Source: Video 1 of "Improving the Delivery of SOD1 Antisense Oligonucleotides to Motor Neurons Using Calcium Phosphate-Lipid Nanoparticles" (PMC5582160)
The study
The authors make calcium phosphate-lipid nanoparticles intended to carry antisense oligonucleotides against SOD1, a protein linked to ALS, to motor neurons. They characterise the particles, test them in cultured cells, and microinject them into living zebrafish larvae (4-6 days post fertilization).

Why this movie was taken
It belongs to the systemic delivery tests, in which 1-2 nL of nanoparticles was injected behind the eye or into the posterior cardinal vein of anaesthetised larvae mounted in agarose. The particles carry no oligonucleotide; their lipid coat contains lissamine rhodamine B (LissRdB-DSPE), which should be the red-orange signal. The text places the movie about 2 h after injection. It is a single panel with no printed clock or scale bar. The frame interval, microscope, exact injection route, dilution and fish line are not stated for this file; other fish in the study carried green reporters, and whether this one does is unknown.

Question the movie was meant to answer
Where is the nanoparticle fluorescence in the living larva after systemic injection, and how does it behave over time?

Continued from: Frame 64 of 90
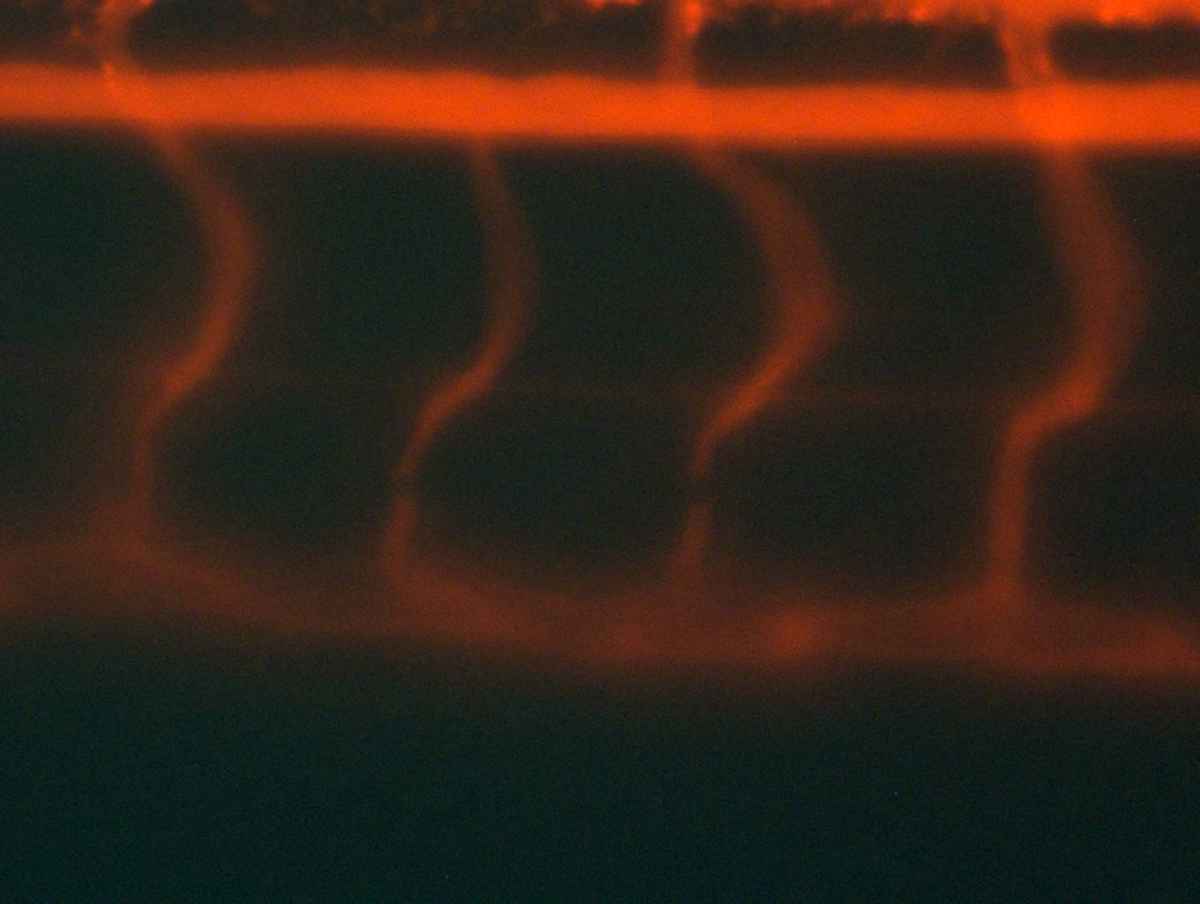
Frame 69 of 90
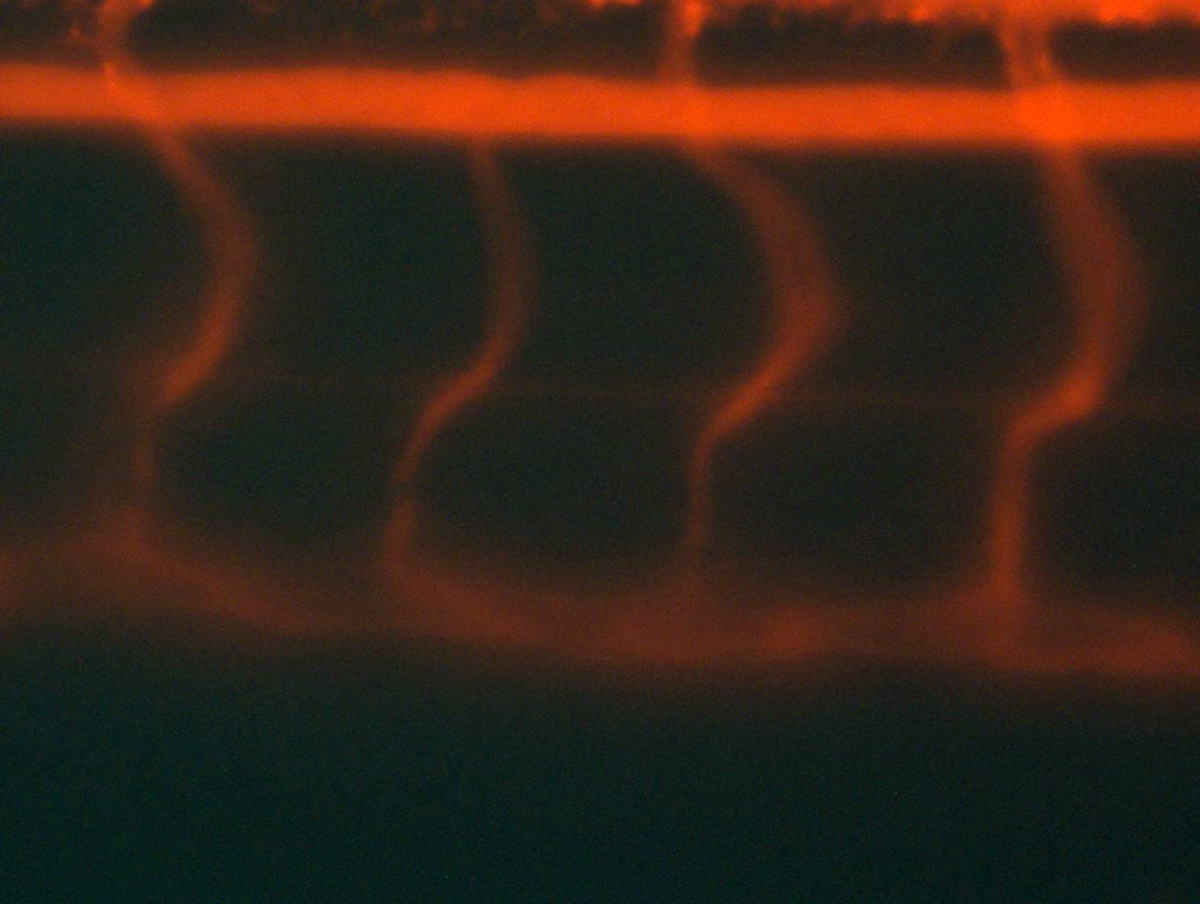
The presumed intersegmental vein between the artery and the widest vein has probably cleared the blood cell that was creeping ventrally. Its plasma-excluding gap steps farther than its own length to just dorsal to the mid-trunk bend, with labelled plasma filling in behind. By the next view the column is continuous and a faint shadow lies beyond the bend, then nearer the aorta. The slow start followed by quick clearance rules out lasting lodging; because the gap speeds up before the bend, the wider lumen cannot be the only cause. By the current frame plasma thins near the anastomotic vessel, perhaps as another cell enters.

The vein on the far side of the artery ends the interval with two dark breaks, one at its bend and one nearer the anastomotic vessel, probably two cells in file.

The presumed artery's break still does not travel. The bright patch in the anastomotic vessel keeps its place, so it is probably a local vessel feature rather than plasma displaced by cells. Rhodamine-lipid label still shows no visible leakage into muscle.

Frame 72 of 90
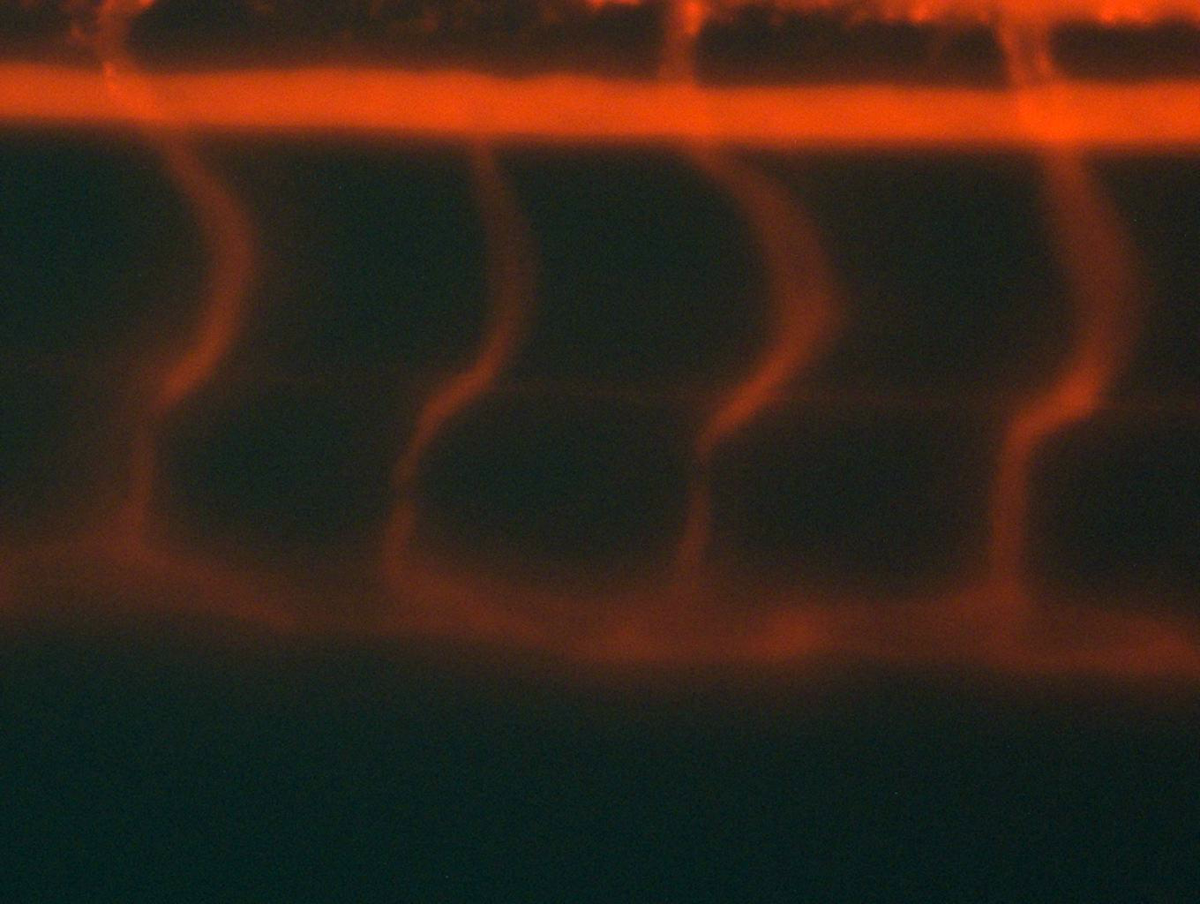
The presumed intersegmental vein between the artery and the widest vein has probably taken in the blood cell that its thinning plasma hinted at, and is now carrying it ventrally. A plasma-excluding gap becomes distinct in its narrow dorsal half and moves toward the mid-trunk bend in each view; it now lies just dorsal to the bend. Labelled plasma lengthens behind it from the dorsal anastomotic vessel. This repeats the passages seen before, again favouring venous drainage of cells in single file, but the cell has not yet cleared the bend.

The vein on the far side of the artery clears the break at its bend, and a shadow continues through its ventral half toward the aorta, so that cell has probably drained. By the current frame another break lies at the bend.

The presumed artery's break stays in place, still probably a lodged cell. Rhodamine-lipid label remains in plasma and in the stationary ventral clumps, with no visible spread into muscle.

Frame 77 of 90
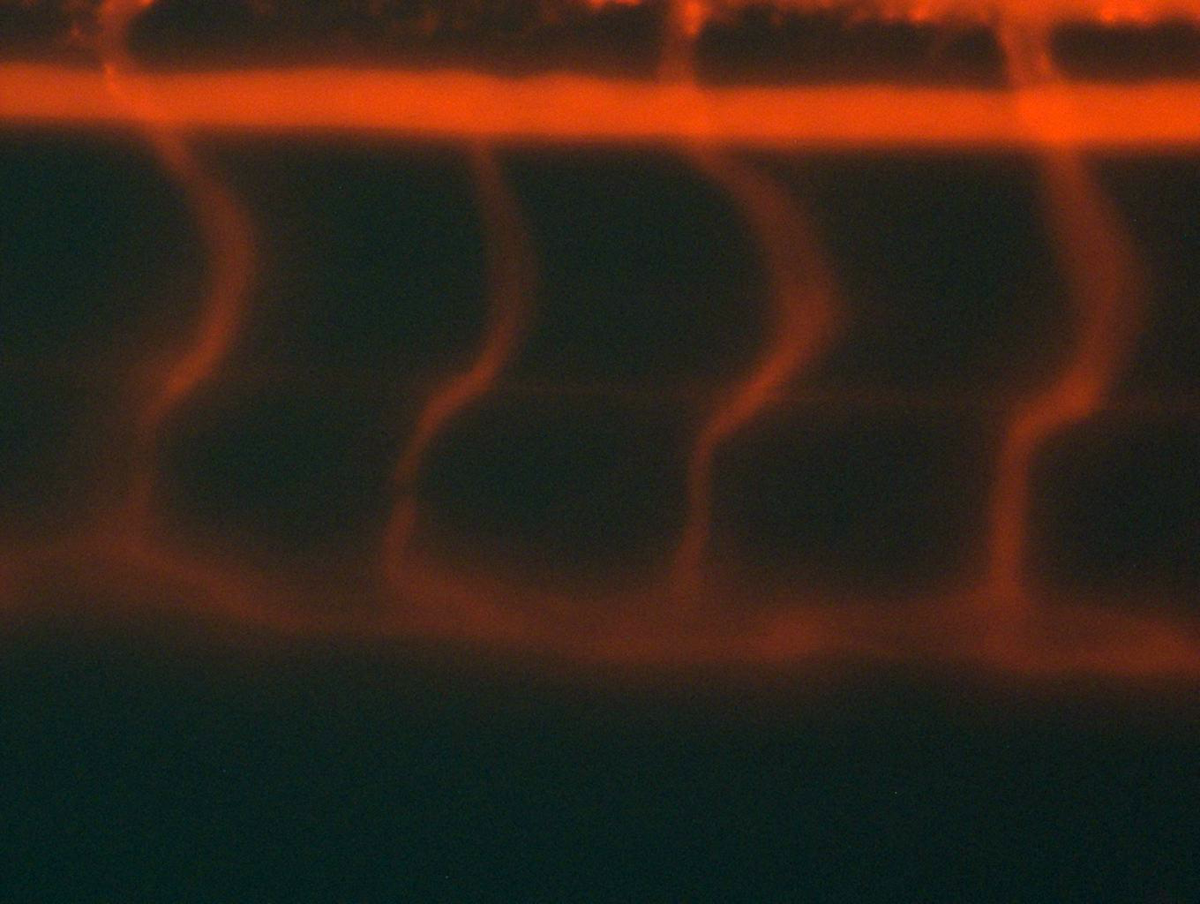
The presumed intersegmental vein between the artery and the widest vein has probably passed two blood cells in quick succession. The gap just dorsal to its mid-trunk bend crosses it and continues as a faint shadow in the ventral half. Meanwhile a fresh gap appears closer to the dorsal anastomotic vessel, shifts toward the bend, then fades to a shadow just beyond it, and the dorsal column is continuous by the current frame. The second cell spends fewer views in the narrow half than several earlier cells, so transit time varies, perhaps with cell size, deformation or driving pressure.

The vein on the artery's far side also carries a cell: a break near the anastomotic vessel moves closer to the bend in the next view.

The presumed artery's break sharpens at the same site while the veins keep clearing, as a lodged cell would. Rhodamine-lipid label still fills the plasma and the stationary ventral clumps, with no visible spread into muscle.

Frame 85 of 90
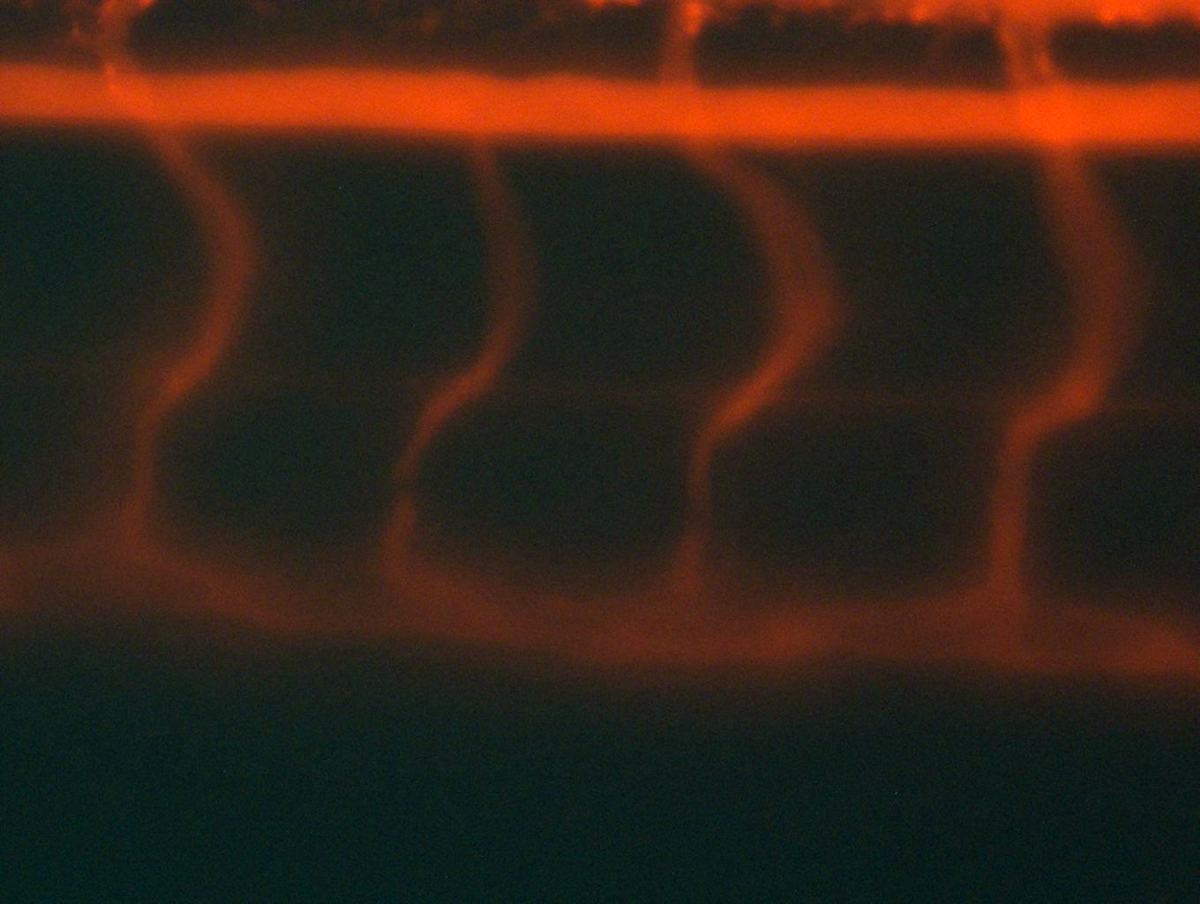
The presumed intersegmental veins keep draining, with a pause between cells. In the vein between the artery and the widest vein, a gap forms in the narrow dorsal half, crosses the mid-trunk bend and moves on as a faint shadow through the ventral half; a second dimming behind it also clears. The dorsal column then stays continuous for several views. By the current frame a faint gap has appeared there again, with plasma on both sides, so another blood cell has probably entered; it has not yet shown a direction. Such uneven spacing would be expected if cells arrive from the anastomotic vessel irregularly.

The vein on the artery's far side again has its plasma column cut off at the bend for one view, then refills as a shadow appears ventrally, and ends brighter dorsally than before. Its faintness was therefore reversible, probably from cells passing rather than a closed vessel.

The presumed artery's break still has not travelled, as a lodged cell would behave. Rhodamine-lipid label still fills the plasma and the stationary ventral clumps, with no visible spread into muscle.

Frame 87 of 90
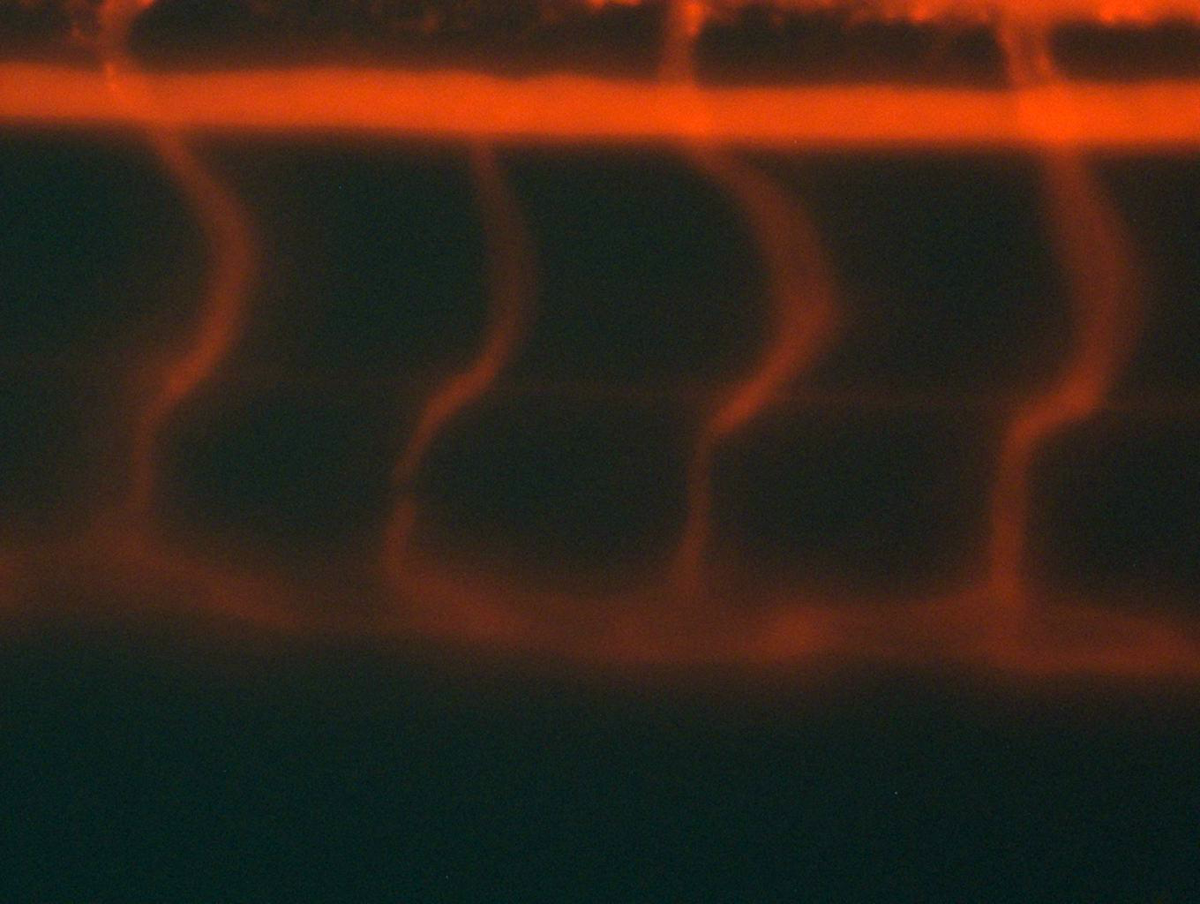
The presumed intersegmental vein between the artery and the widest vein has probably moved its newly entered blood cell ventrally and admitted a second. The faint gap in its narrow dorsal half is replaced in the next view by a weak shadow beyond the mid-trunk bend, while a new dimming lies near the anastomotic vessel. By the current frame the plasma column ends abruptly at the bend, with a thinner, dim but unbroken stretch behind it, and the leading shadow has crept a little farther. The cut-off at the bend is therefore probably the second cell. The first step is large, so the identity of the leading cell is likely rather than certain.

The presumed artery's break sharpens again at the same site, consistent with a lodged cell. The bright patch in the dorsal anastomotic vessel is again more distinct where it appeared before, which favours a local vessel feature whose visibility varies with passing cells or focus. Rhodamine-lipid label still fills the plasma and marks the stationary ventral clumps, with no visible spread into muscle.

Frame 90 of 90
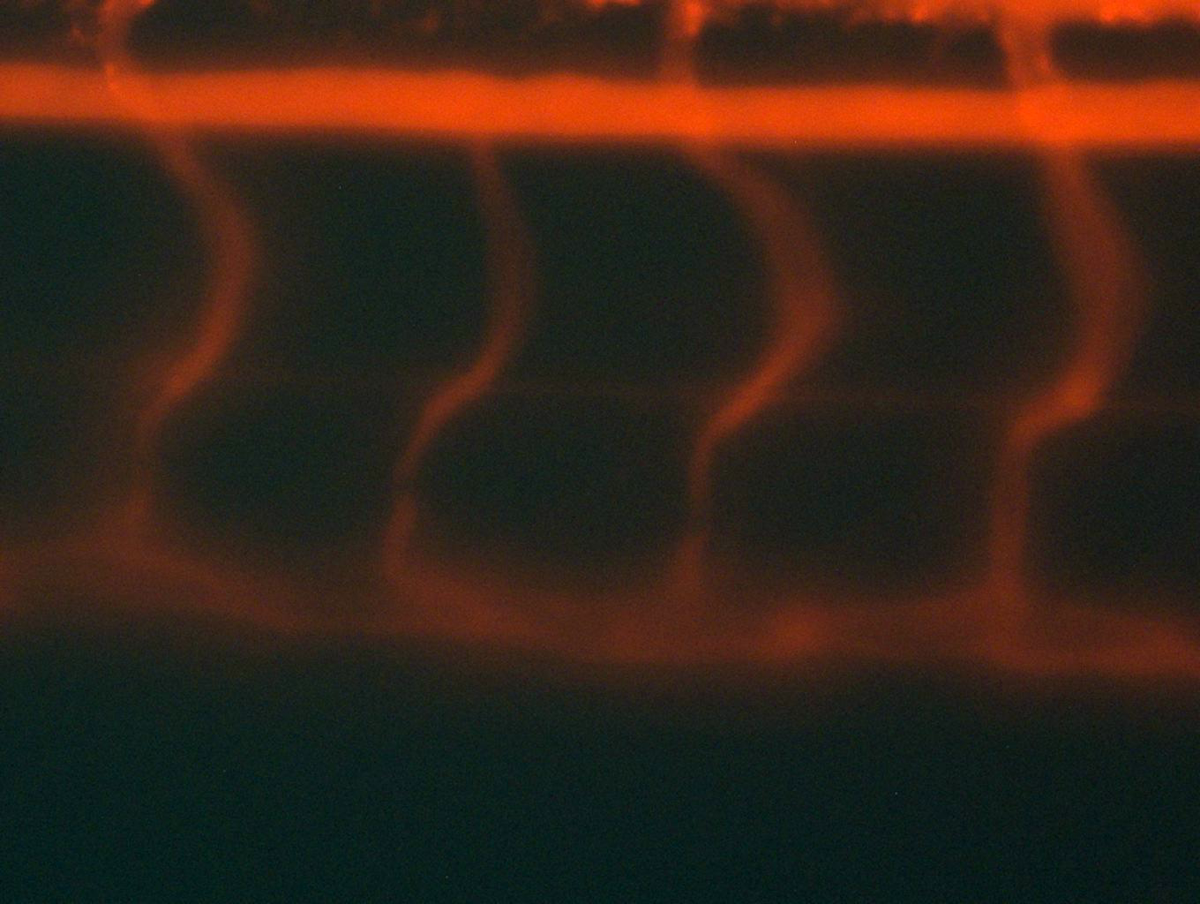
The presumed intersegmental vein between the artery and the widest vein has probably let its paused blood cell past the mid-trunk bend. The abrupt end of the plasma column there is replaced by labelled plasma, with a faint shadow beyond the bend. The narrow dorsal half is dim in the first view, probably from a following cell, fuller in the next, and now has a gap nearer the dorsal anastomotic vessel. Another cell has probably entered, but the movie ends before it shows a direction. The vein on the artery's far side also ends with a break dorsal to its bend.

The presumed artery's break remains to the end. Since early in the movie it has sat where plasma once filled the lumen, so a lodged cell is the best reading. On its aortic side, label in the artery has faded by nearly a fifth since the first frame, while the aorta and veins hold steady. Plasma there is probably bleaching without being replaced.

Over the whole movie, rhodamine-lipid label persists in flowing plasma and in stationary ventral clumps, probably bound or captured there, with no visible spread into muscle. That shows circulating lipid label, not intact particles or delivery to motor neurons.

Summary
The larva's circulation carries the rhodamine-lipid label through what are probably the dorsal aorta, intersegmental vessels, dorsal anastomotic vessel and ventral cardinal or caudal vein. About 2 h after injection, labelled plasma fills these vessels and blood cells appear as dark gaps. Times are frame numbers because the interval is unknown.

Two presumed intersegmental veins drain ventrally. In the one between the artery and the widest vein, cells hardly move in frames 1-10, then gaps repeatedly pass from near the anastomotic vessel through the mid-trunk bend and fade in the ventral half (frames 10-20, 42-47, 60-67 and 69-77). In the vein on the artery's far side, gaps pass in frames 7-10 and 16-21, and shadows reach close to the aorta in frames 34-36 and 39-42. Plasma in the anastomotic vessel drifts from the artery's side toward the widest vein, whose own flow is too fast to follow reliably.

The presumed artery's break creeps dorsally by about its own length in frames 1-17, then stays, so it is probably a cell that lodged. Bright clumps along the ventral vein stay put, and muscle gains no visible signal through frame 90.

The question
The nanoparticle lipid label lies mainly inside blood vessels, with concentrated, stationary signal along the presumed ventral vein. Frames 1, 48, 69 and 90 show this distribution persisting. Aortic signal stays within about 2%, the clumps dim by about 5-10%, probably from bleaching, and muscle signal does not rise. The tint in frame 32 is a recording fault that spares the channel carrying most of the rhodamine signal. Moving gaps, such as those at frames 60-67, show that the labelled plasma is mobile.

The movie answers the question partly. It localises the label in one trunk or tail region over a short, unspecified period. It cannot show distribution elsewhere, earlier uptake, slight leakage, intact particles or entry into motor neurons.

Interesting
1. The ventral vein holds stationary label clumps. In zebrafish embryos, macrophages and scavenger endothelial cells of the caudal vein clear nanoparticles, and loss of Stabilin-2 largely abolished endothelial uptake of one type [PMC9665412]. Stationary signal is clear here, but uptake and cell identity are guesses. Confocal imaging in endothelial and macrophage reporter fish, with and without a stabilin-2 mutation, would test this.

2. Blood cells creep through a vein's narrow dorsal half, then clear quickly. Shadows farther along the vein stall and restart with them (frames 1-17 and 47-52), so a cell in the narrow lumen probably throttles the whole vessel. In the zebrafish trunk, red cells transiently block fine vessels, and this feedback evens out cell traffic between segments [PMC5747476]. I am fairly confident of the pattern, less so of the cause. Fast imaging with red-cell and endothelial reporters, plus heartbeat recording, would separate calibre, cell deformation and pressure.

3. The presumed artery's break persists while neighbouring veins clear, and label on its aortic side fades by nearly a fifth while the aorta and veins hold steady. A lodged cell with nearly stagnant plasma bleaching behind it would explain both, although a focus change cannot be excluded. Red-cell labelling and local photobleaching would test for stagnation, and uninjected or dye-only controls would test whether particles contribute.

